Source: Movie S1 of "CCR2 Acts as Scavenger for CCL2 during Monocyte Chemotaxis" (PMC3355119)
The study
The authors film primary, untransfected monocytes from healthy donors' blood near a micropipette releasing fluorescent CCL2, and ask what happens to the chemokine and its receptor during chemotaxis.

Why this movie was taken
It is the basic recording, with no inhibitor or competing chemokine. Cells lie on glass coated with poly-D-lysine and Matrigel, at 37°C. The micropipette dispenses 100 nM CCL2-mCherry at constant backpressure; its position is not given in the caption. Single panel: grey is the transmitted-light (DIC) image, red is mCherry fluorescence (excitation 594 nm, emission 620–680 nm), overlaid. Red reports the tagged chemokine; CCR2 itself is not labelled. Confocal microscope, 63× objective, one frame every 5 s; the printed clock (mm:ss) runs from 00:00 to 16:50. No scale bar; the authors measured resting monocytes at about 8.9 µm mean diameter.

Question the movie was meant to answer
How do monocytes behave over time when exposed to a local source of CCL2, and where, if anywhere, is the labelled chemokine seen in relation to the cells?

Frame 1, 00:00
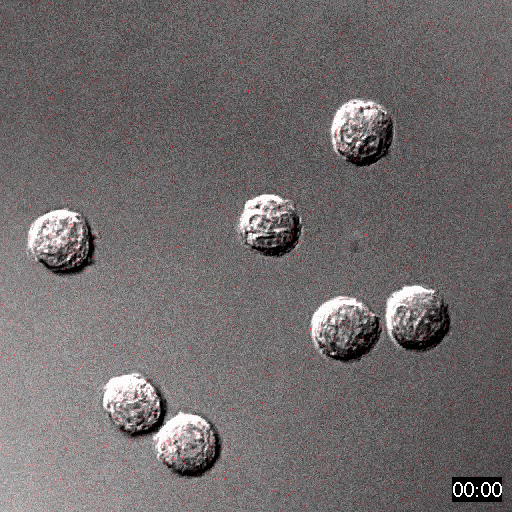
Seven human monocytes rest on the coated glass in an unstimulated-looking state: each is nearly round, with no broad lamellipodium in front or drawn-out tail behind, so none has visibly chosen a direction. Their surfaces are roughened by folds, most strongly in the central cell; such folds probably hold spare membrane that a cell can use when it spreads.

Monocytes are blood cells that CCL2 recruits to inflamed tissue. From other work, CCL2 binding to CCR2, a G-protein-coupled receptor, activates Gi, and downstream PI3K and Rac signalling drives actin assembly on the side facing more ligand while myosin contracts the rear. Receptors that have bound ligand are commonly internalized, which can carry chemokine into endosomes and also remove it from the surroundings.

The experiment tests whether a local CCL2 source makes these cells polarize and migrate, and whether they bind or take up the ligand. So far CCL2-mCherry shows only sparse specks spread alike over cells and bare glass, which reads as detector noise, with no plume, membrane rim or internal spots. Chemokine below the detection limit could still be present, and since CCR2 is unlabelled, its position can't be seen.

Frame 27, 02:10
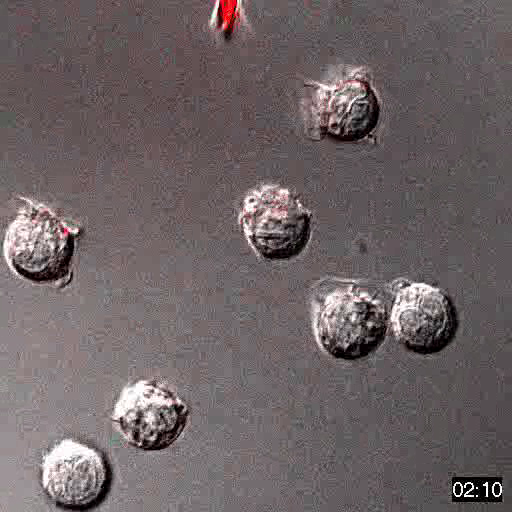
The monocytes have switched from rest to active, increasingly polarized actin assembly. The CCL2 pipette arrives at 00:25, and a faint CCL2-mCherry haze spreads through the field, strongest near the source. Spiky ruffles begin within about 5–10 s and by 00:45 most cells have them, including distant ones, in places around much of their edge. Such speed fits CCR2–Gi signalling to Rac, although flow from the arriving pipette could contribute. The ruffles then become concentrated on the pipette-facing side: the nearest cell now spreads a thin lamella toward the source, and the left cell of the right-hand pair has a broad veil on its facing edge. Its right-hand neighbour responds early but briefly, piling up a ruffled lobe about 4 µm tall toward the source by 01:25 and taking most of it back by now. Local excitation with wider inhibition probably sharpens the bias in the others.

Small CCL2-mCherry spots mark the ruffled sides of the central, nearest and far-left cells. This suggests binding or early uptake, but overlay can't separate surface from interior.

The lowest cell slid more than a diameter sideways while staying round apart from a few brief spikes, so it is probably loosely attached and drifting rather than chemotaxing.

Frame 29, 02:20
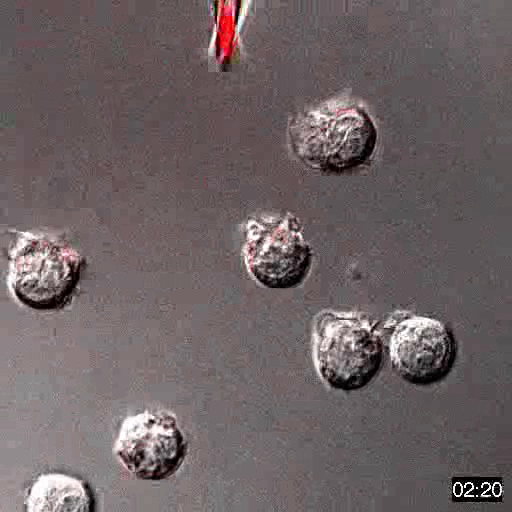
The nearest monocyte is moving from protrusion toward crawling. Its thin lamella has filled with granular cytoplasm and become a second lobe beside the rounder body, and its outer edge has advanced by about a tenth to a fifth of a cell diameter. Actin probably extended the front first, with cytoplasm then flowing in, perhaps pushed by rear myosin; neither is labelled. The common shift of the cells and pipette is a field movement, not migration.

The central cell raises two upright ruffles on its pipette-facing side, while the left cell of the pair keeps its frontal veil. Ten seconds of remodelling without reversal suggests that polarity is being maintained.

CCL2-mCherry spots persist on the central cell's front and flank and now appear at several places across the far-left cell's front half. Clustered bound ligand or early endosomes would both fit.

After allowing for the common shift, the lowest cell still slides sideways by about 2 µm while staying round, supporting passive drift.

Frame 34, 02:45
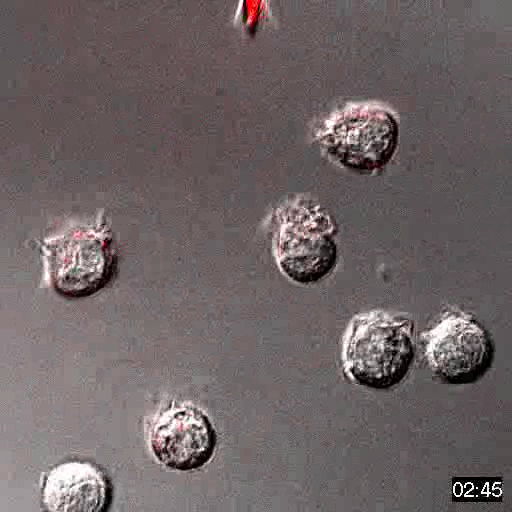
The monocytes now commit to a front and a rear, and the central cell polarizes fastest. Its separate ruffles are replaced by one veil that fills with granular cytoplasm. The front advances roughly 2 µm relative to the pair while the smooth, rounded rear follows by less than 1 µm, so the cell elongates. This fits Rac-driven actin leading and myosin contraction catching up, though neither is labelled.

The nearest cell's two lobes merge into one body with a tapered, ruffled side, suggesting that its contents flowed into the earlier lobe. The far-left cell's rear creeps forward, and the lower cell raises new spikes on its source-facing side, so the more distant cells are orienting too. All this continues although the pipette was pulled back about 5 µm by 02:30.

CCL2-mCherry spots favour the fronts of the central, far-left and nearest cells, with few on the pair. Bound ligand carried on ruffles or early endosomes could each explain this.

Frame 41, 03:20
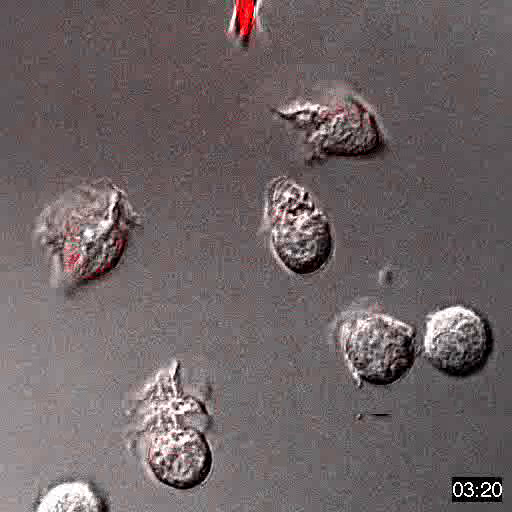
The monocytes now turn polarity into migration along the gradient. The central cell narrows into a teardrop as its ruffled front advances about 2–3 µm and its smooth rear follows by about 1 µm, so protrusion still leads retraction. The nearest cell extends a pointed arm toward the pipette after 03:00, and its trailing edge follows by about 2 µm. The far-left cell fans out a broad lamella and draws its rear into a point. The lower cell also grows a source-facing arm, but its sudden necked shape is probably a scanning jolt: it and the lowest cell jump about 4 µm in one frame while cells above stay put.

The responses differ: in the pair, the left cell keeps its veil while the right loses its ruffles and rounds up, perhaps because its signal is weaker.

CCL2-mCherry spots in the far-left cell now cluster in the body behind the lamella rather than at the front. Endocytosis or rearward surface flow of bound ligand could each explain this.

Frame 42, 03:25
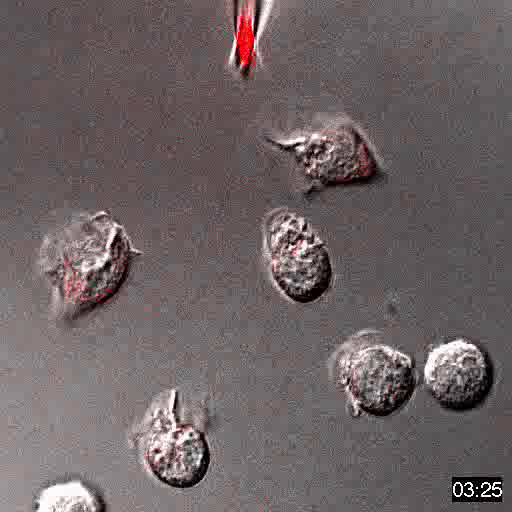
The monocytes keep the polarity they already had, and little real migration can be read from these 5 s. The pipette and upper cells shift together by about 4 µm while the two lowest cells barely move. This completes the jolt that caught the previous frame mid-scan, so the lower cell's long, necked arm was largely distortion: it is really a rounded body with a narrow source-facing spike and thin veil.

The nearest cell is still remodelling. Its arm thins at the base and its tip reaches about 1 µm sideways toward the pipette's axis, probably through local actin assembly, while its body becomes more compact. The left cell of the pair holds a clearer arched veil in front of its body; its right neighbour stays round.

CCL2-mCherry spots now gather on the nearest cell's flank away from the arm, behind the central cell's ruffled front, and in the far-left cell's rear half. That favours rearward transport or endocytosis of bound ligand, but overlay can't separate surface from interior.

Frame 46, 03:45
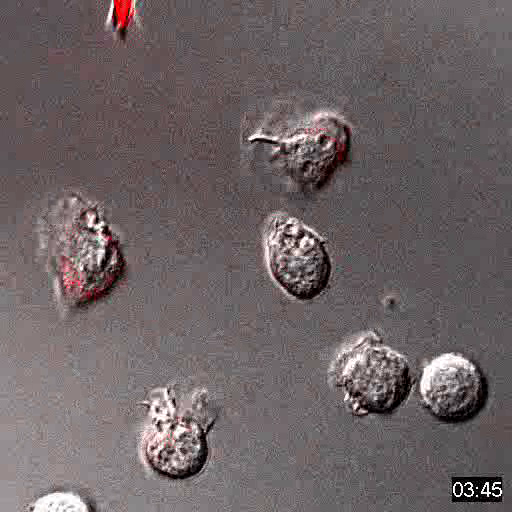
The nearest monocyte now moves its body as well as its front. A thin fan of lamella spreads around its arm, and its trailing corner retracts by roughly 4 µm, carrying the CCL2-mCherry-marked flank along. Actin is probably widening the front while myosin pulls in the rear. Retraction was under way by 03:35, before most of the pipette's later move (about 17 µm sideways and 5 µm farther off), so this is not yet evidence of re-steering.

The far-left cell loses its side spikes, narrows and extends its lamella sourceward by 2–3 µm as its rear follows. Its ligand stays concentrated in the rear half, again fitting rearward transport or endocytosis. The lower cell replaces its single spike with several ruffles, and its body follows about 1 µm, while the central cell keeps its polarity but barely advances.

The two round cells slip about 2 µm away from the source, probably because weak adhesion leaves them open to flow, perhaps stirred by the pipette.

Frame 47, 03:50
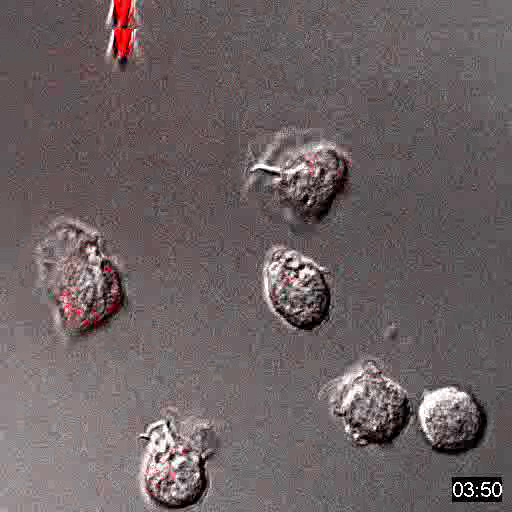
The monocytes maintain their fronts but spend these 5 s remodelling them more than travelling. Nearly all the apparent motion is a shared field jolt of about 4 µm, caught mid-scan where the pipette is cut in two, and it carries the lowest cell out of view. After that correction, only the far-left cell clearly creeps sourceward, by roughly 0.5–1 µm, as its lamella becomes a smoother fan.

The nearest cell keeps its arm while its surrounding lamella folds into an arched ruffle, and the left cell of the pair throws a thin flap outward from its veil and gathers a peak toward the source. Fast actin turnover probably lets the fronts keep probing without losing polarity. The right cell's outline turns slightly angular, too little to call polarization.

CCL2-mCherry remains as discrete spots in the far-left cell's rear half, and spots are now clearer behind the ruffles in the central and lower cells. This fits endocytic compartments, although clustered surface ligand could look similar and such dim spots flicker between frames.

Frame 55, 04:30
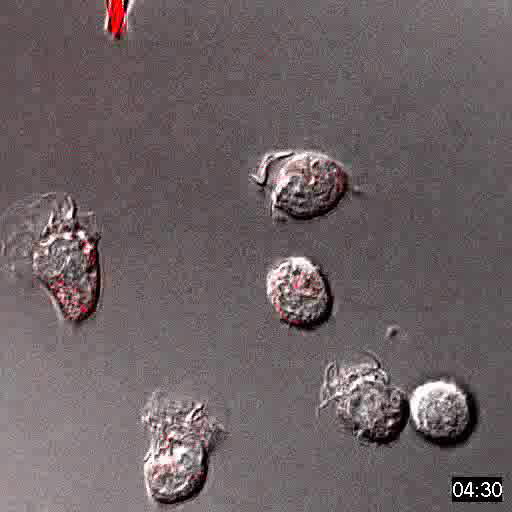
The monocytes diverge, some advancing while others collapse or rebuild their fronts. The far-left cell migrates most clearly: its thin lamella expands, its front gains 3–4 µm and its rear follows by about 2 µm, narrowing into a tail. CCL2-mCherry still marks the tail but also dots the body's margin, so it is not simply confined to the rear.

The nearest cell loses its arm and lamella by 04:05 and rounds up, then from 04:15 raises a new flap on the same side, perhaps because retained polarity or the persisting gradient restarts actin assembly there. The central cell's front retracts 1–2 µm while its rear stays put, shortening it; ligand spots gather more clearly inside its outline, suggesting endosomes.

The lower cell extends its ruffled front by about 3 µm with little rear movement, while the pair's left cell ruffles without travelling. Its round neighbour slides into contact, again probably passively. The pipette withdraws about 5 µm only after 04:25, too late to explain these changes.

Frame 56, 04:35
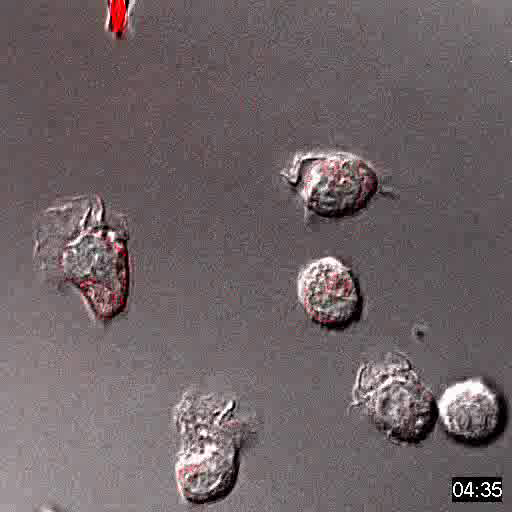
The monocytes mainly hold their polarity and refold their fronts, with little travel in these 5 s. All of them shift together by about 4 µm while the pipette has not moved; it is scanned earlier in the frame, so this is most likely another mid-scan field jolt, and the source cannot be said to have changed direction relative to the cells.

The far-left cell keeps its broad lamella and tail while its side spikes merge into fewer upright folds and the notch before its tail deepens, perhaps through myosin contraction. The nearest cell folds its new flap closer to the body, which tapers toward a clearer thin trailing fibre, probably a remaining adhesion. The veil on the pair's left cell becomes more compact; its neighbour stays round.

CCL2-mCherry now lines the far-left cell's flank and tail more continuously, which fits surface-bound ligand or vesicles just beneath the membrane. In the central cell, spots remain inside the outline and along the rear edge.

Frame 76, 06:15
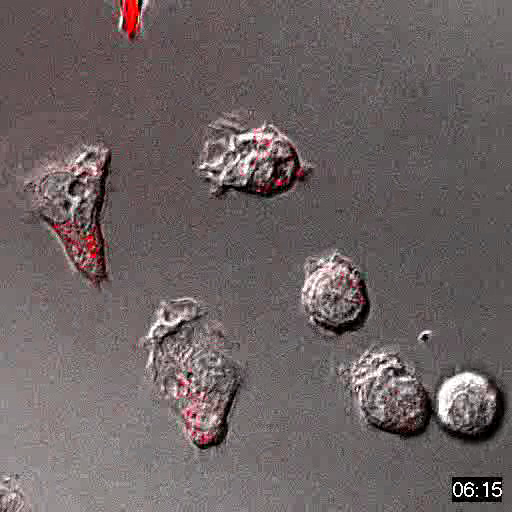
Three monocytes now truly migrate toward the CCL2 source. The nearest travels about 12 µm, protrusion first: its flap becomes an arm tipped by an upright sheet, then a ruffled lobe joined to the round body by a narrow neck at 05:40. Only afterward do body and rear surge forward and merge with that lobe, as if actin built and anchored a front before myosin drove the contents through. The far-left cell folds its lamella, rebuilds a front and moves more steadily, its rear gaining 5–6 µm. The lower cell's front gains about 13 µm and its rear 8 µm.

CCL2-mCherry spots brighten and concentrate in these three cells' rear halves, most clearly in the far-left cell from 05:40. Continued uptake into rear endosomes is likely, though surface clusters remain possible.

The central cell has ligand spots but stays round with small frontal ruffles, so visible ligand alone doesn't ensure migration. The right-hand cell of the pair remains round, with almost no label.

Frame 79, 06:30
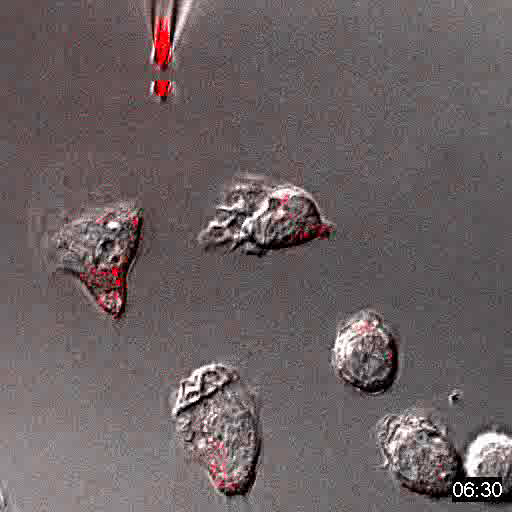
The monocytes now complete another step of crawling: rear retraction catches up in two of the migrating cells while the nearest protrudes. After allowing for the shared field shift, which the pipette ends up following, the far-left cell's tail shortens by about 4 µm, at a fairly even pace, as its front corner barely advances. The lower cell's rear gains about 2 µm while its front folds into zigzag ruffles, so it becomes more compact. Myosin contraction with loosening rear adhesions would fit both.

The nearest cell does the opposite: a ruffled fan extends about 4 µm sideways, roughly toward the pipette's axis, and its pointed rear follows by only about 1 µm. A fold separates fan from body, probably the start of another protrude-then-flow cycle.

CCL2-mCherry stays in the rears of all three and becomes denser in the nearest cell's trailing point. In the barely moving central cell, however, spots now also gather just behind a small hooded front, so ligand isn't automatically sent rearward; rear accumulation may require established polarity. The pair remains in place.

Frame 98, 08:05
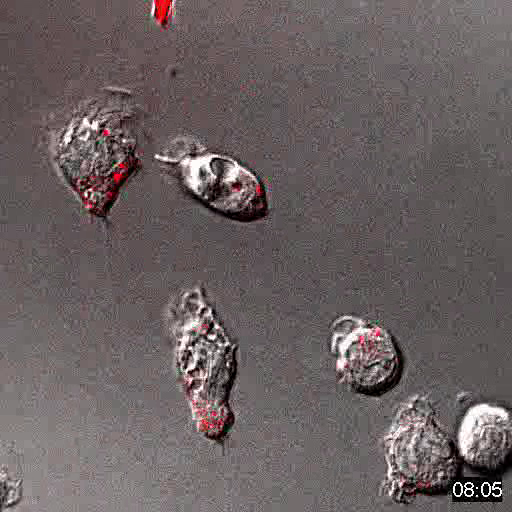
Three monocytes now chemotax persistently, although the pipette withdrew about 10 µm by 06:45. The far-left cell advances fastest, about 15 µm. Its lamella leads first and lengthens the body until about 07:35; its rear then speeds from roughly 2 to 4 µm per 15 s and shortens it, leaving thin retraction fibres. Myosin contraction and release of rear adhesions probably follow the actin-driven front. The lower cell's front gains about 11 µm and its rear 8 µm, drawing out a knob-like uropod.

The nearest cell gathers in its ruffled fan around 07:20–07:35, moves its rear forward about 9 µm overall, then throws out a new curved flap. A large round hollow persists in its body from 07:35, perhaps a macropinosome or an open ruffle cup.

CCL2-mCherry stays mainly rearward in all three, with some spots well within the nearest cell's outline, supporting endosomal uptake. The central cell holds its spots near a growing frontal hood but stays put, again linking rear accumulation to established migration.

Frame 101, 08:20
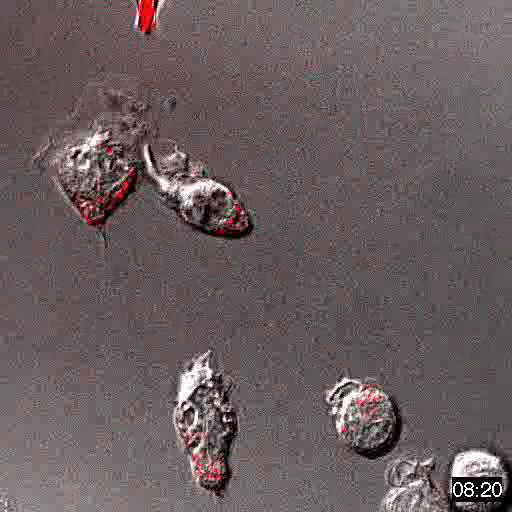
The two cells nearest the CCL2 source begin another protrusive burst, with their rears following more slowly. After allowing for the uneven field jolt, the far-left cell's thin lamella advances about 5–6 µm, mostly by 08:15, while its rear gains about 3 µm. That is fast for actin growth alone, so an existing fold may also be unfurling. The nearest cell extends its curved flap into a long arm, reaching about 6 µm farther and meeting or overlapping its neighbour's lamella; its rear follows by about 3 µm and its hollow becomes less distinct.

The lower cell instead gathers its front into a peak while its rear creeps up about 1 µm, consistent with contraction catching up. The central cell still only ruffles.

CCL2-mCherry now lines the far-left cell's rear flank more continuously and dots the nearest cell's rear margin. This marginal pattern fits surface ligand or vesicles just beneath the membrane. The central cell's ligand still lies behind its hood. The pipette's roughly 4 µm withdrawal by 08:20 came after the burst began.

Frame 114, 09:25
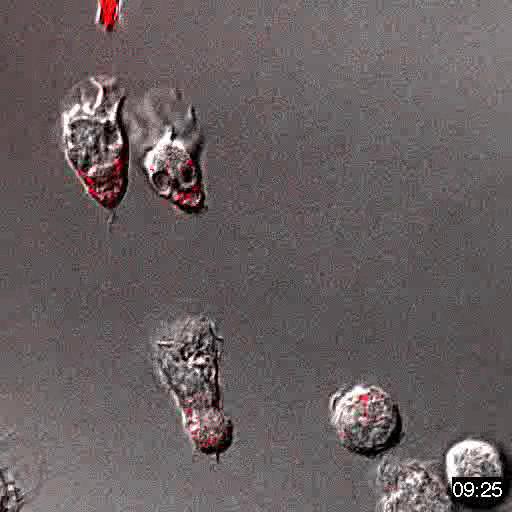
The three leading monocytes consolidate overextended fronts into narrower, source-directed bodies, then start new protrusions. The far-left cell folds in its side lamellae between 08:40 and 09:05, narrowing from about 16 to 9 µm; front and rear then both advance, each gaining roughly 5 µm by the end, toward a pipette now almost straight ahead. The lower cell reverses its earlier order: its rear gains about 4 µm before 09:05 while the front stalls, then a flat lamella extends 4–5 µm. Contraction probably drives cytoplasm forward before actin rebuilds the front.

The nearest cell withdraws its long arm, swings its axis toward the source and raises a large, out-of-focus veil, while its rear gains about 7 µm, fastest after 09:05.

CCL2-mCherry dots the lower cell's rounded uropod throughout, favouring vesicles. The nearest cell's two large hollows lack obvious luminal label; if they are macropinosomes, bulk fluid probably contributes little to the visible ligand. The central cell's hood collapses, leaving its internal spots and position largely unchanged.

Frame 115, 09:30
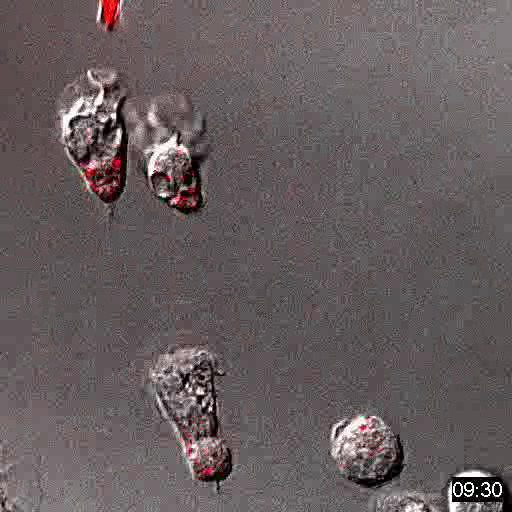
The leading monocytes keep crawling by remodelling their fronts, but little travel fits into these 5 s. The lower cells appear to drop about 4 µm together while the pipette and upper cells stay put, which is a mid-scan field jolt rather than retreat.

The far-left cell advances about 1 µm at the front and slightly less at the rear. Its frontal ruffle curls into a small cup nearest the pipette, probably because actin-driven sheets are bending back on themselves. The nearest cell reshapes its raised veil into rounded lobes and narrows its body while its rear barely moves. Its right-hand hollow becomes smaller and less distinct, perhaps by closing, shrinking or leaving focus.

The lower cell's flat lamella looks more granular, suggesting that cytoplasm is filling it, with its uropod still joined by a tapered neck. The central cell keeps its small hood and stays put.

CCL2-mCherry remains in the three migrating rears, now as distinct clumps across the far-left cell's rear, which favours vesicles but doesn't exclude surface clusters.

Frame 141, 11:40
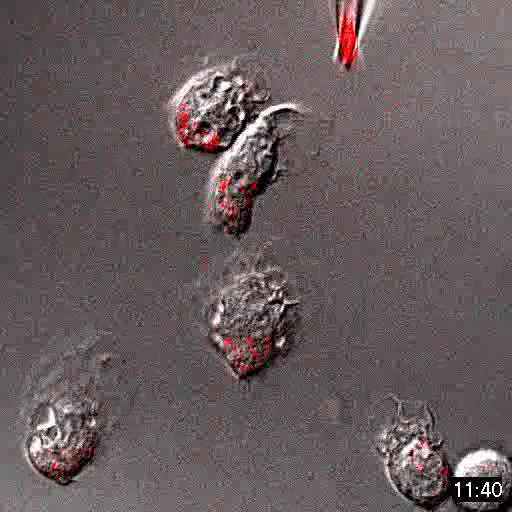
The leading monocytes now re-steer as the CCL2 source moves about 26 µm sideways in steps, better evidence for chemotaxis than a retained heading. The far-left cell still points toward the old position at 09:50, then rounds and builds a broad ruffled front on the new source-facing side by 10:35. Its CCL2-mCherry, previously at the old rear tip, settles opposite this new front, so label follows the changing polarity axis.

The nearest cell turns protrusion-first: its flap becomes a curved arm toward the pipette while its rear gains little. New actin assembly probably outpaces the old front before myosin reorganizes the rear.

The lower cell gains roughly 15–17 µm relative to the central cell, absorbing its uropod fastest around 10:35–10:55; speckles now fill its compact rear, favouring vesicles. A cell entering from the left shows the same lamella-front, ligand-rear arrangement.

The presumed central cell finally elongates behind ruffled lobes, its ligand still not rearward. Its round neighbour slides about 6 µm toward it without polarizing, while the central cell's body stays level with the other cells, so the approach is probably the neighbour's passive drift.

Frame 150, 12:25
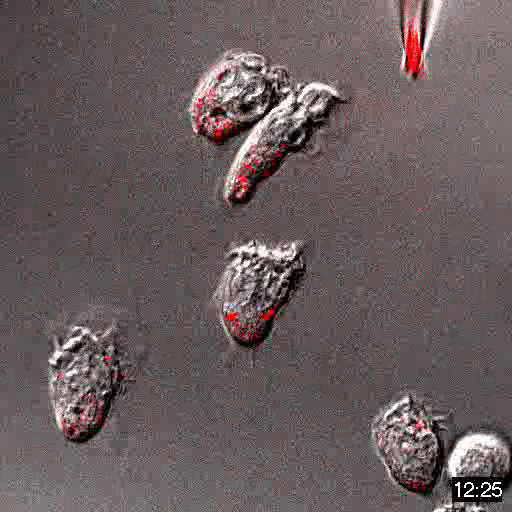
The source steps about 7 µm sideways by 11:50 and 3 µm more after 12:20, and the nearest monocyte steers after it. Its curved arm breaks into sheets and finger-like ruffles by 12:10, then consolidates into one hooded lobe. The body swings roughly 15° toward the pipette as the blunt rear narrows into a smooth tail. Competing actin protrusions probably explore first, and the best-stimulated one wins.

The lower cell and the left newcomer do the reverse: their rears gain steadily, up to 5 and 7 µm (perhaps 2–3 µm is shared drift), while their broad lamellae fold into compact ruffled fronts. This again suggests myosin contraction catching up.

CCL2-mCherry stays rearward in all four migrating cells. In the lower cell, scattered speckles give way by 12:10 to two bright rear patches that persist, probably endosomes gathering or fusing, although focus could contribute. The presumed central cell now shows a small patch at its rear tip besides its frontal spots, an early hint that label is following its late polarization. Its round neighbour stays unpolarized.

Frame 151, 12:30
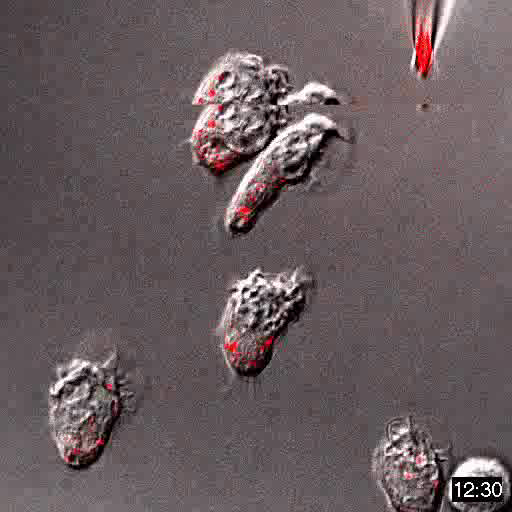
The migrating monocytes keep their fronts and rears in place and mostly refold their leading edges; almost no travel is detectable in these 5 s. The far-left cell's doubled outline and the roughly 4 µm drop of the cells below it come from a mid-scan field jolt, not division or retreat.

After that correction, the nearest cell's tail stays put while its hooded lobe smooths into a continuous cap with a fine, source-facing point. The protrusion that won the earlier competition is probably being stabilized, although the source has stepped only about 1 µm farther sideways, too recently to show new steering. The lower cell's front breaks into sharper peaks that gain at most about 0.5 µm, and the presumed central cell lifts a small box-like flap, fitting fast actin turnover.

CCL2-mCherry's two rear patches in the lower cell and the bright patch in the nearest cell's tail hold their places, so they are lasting structures, probably endosomes, rather than flicker. The jolt hides the central cell's rear tip, so its label redistribution can't be tested.

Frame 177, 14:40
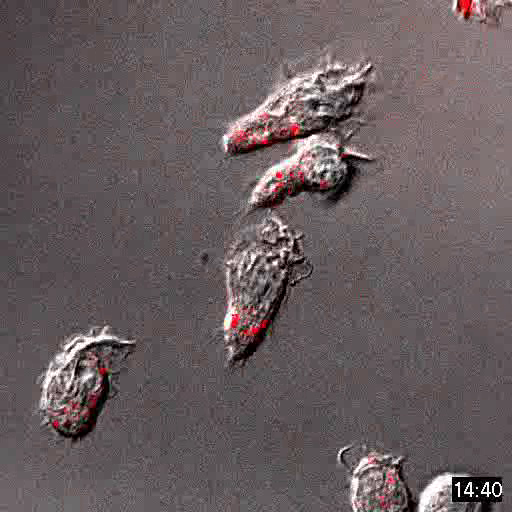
The source steps about 14 µm sideways and 9 µm farther off by 13:35, and the monocytes follow out of phase. The far-left cell advances protrusion-first: it drew out a thin frontal process by 13:15, then a broad ruffled lamella, gaining about 13 µm. Its rear stalled until 13:55 before advancing about 6 µm, fastest at the end. It now leads.

The formerly nearest cell's front stalls after 13:35 and curls into a blunt lobe while its rear catches up about 6 µm. Its neighbour may be depleting or shielding the chemokine.

The lower cell pushes a thin lamella about 10 µm forward from 13:35, which cytoplasm then fills, while its rear lags, gaining only 3–4 µm and mostly after 14:05. Rapid unfolding of membrane probably supplements actin growth.

CCL2-mCherry stays rearward in the leader, around a hollow until 14:20, and the lower cell's two patches persist, supporting endosomes. Spots also appear in the stalled cell's frontal lobe, so rearward placement isn't absolute. The central cell's front retracts about 3 µm. At 13:05 it shows a bright patch behind its front and a fainter one at its rear tip, so its ligand lies at both ends rather than having moved rearward.

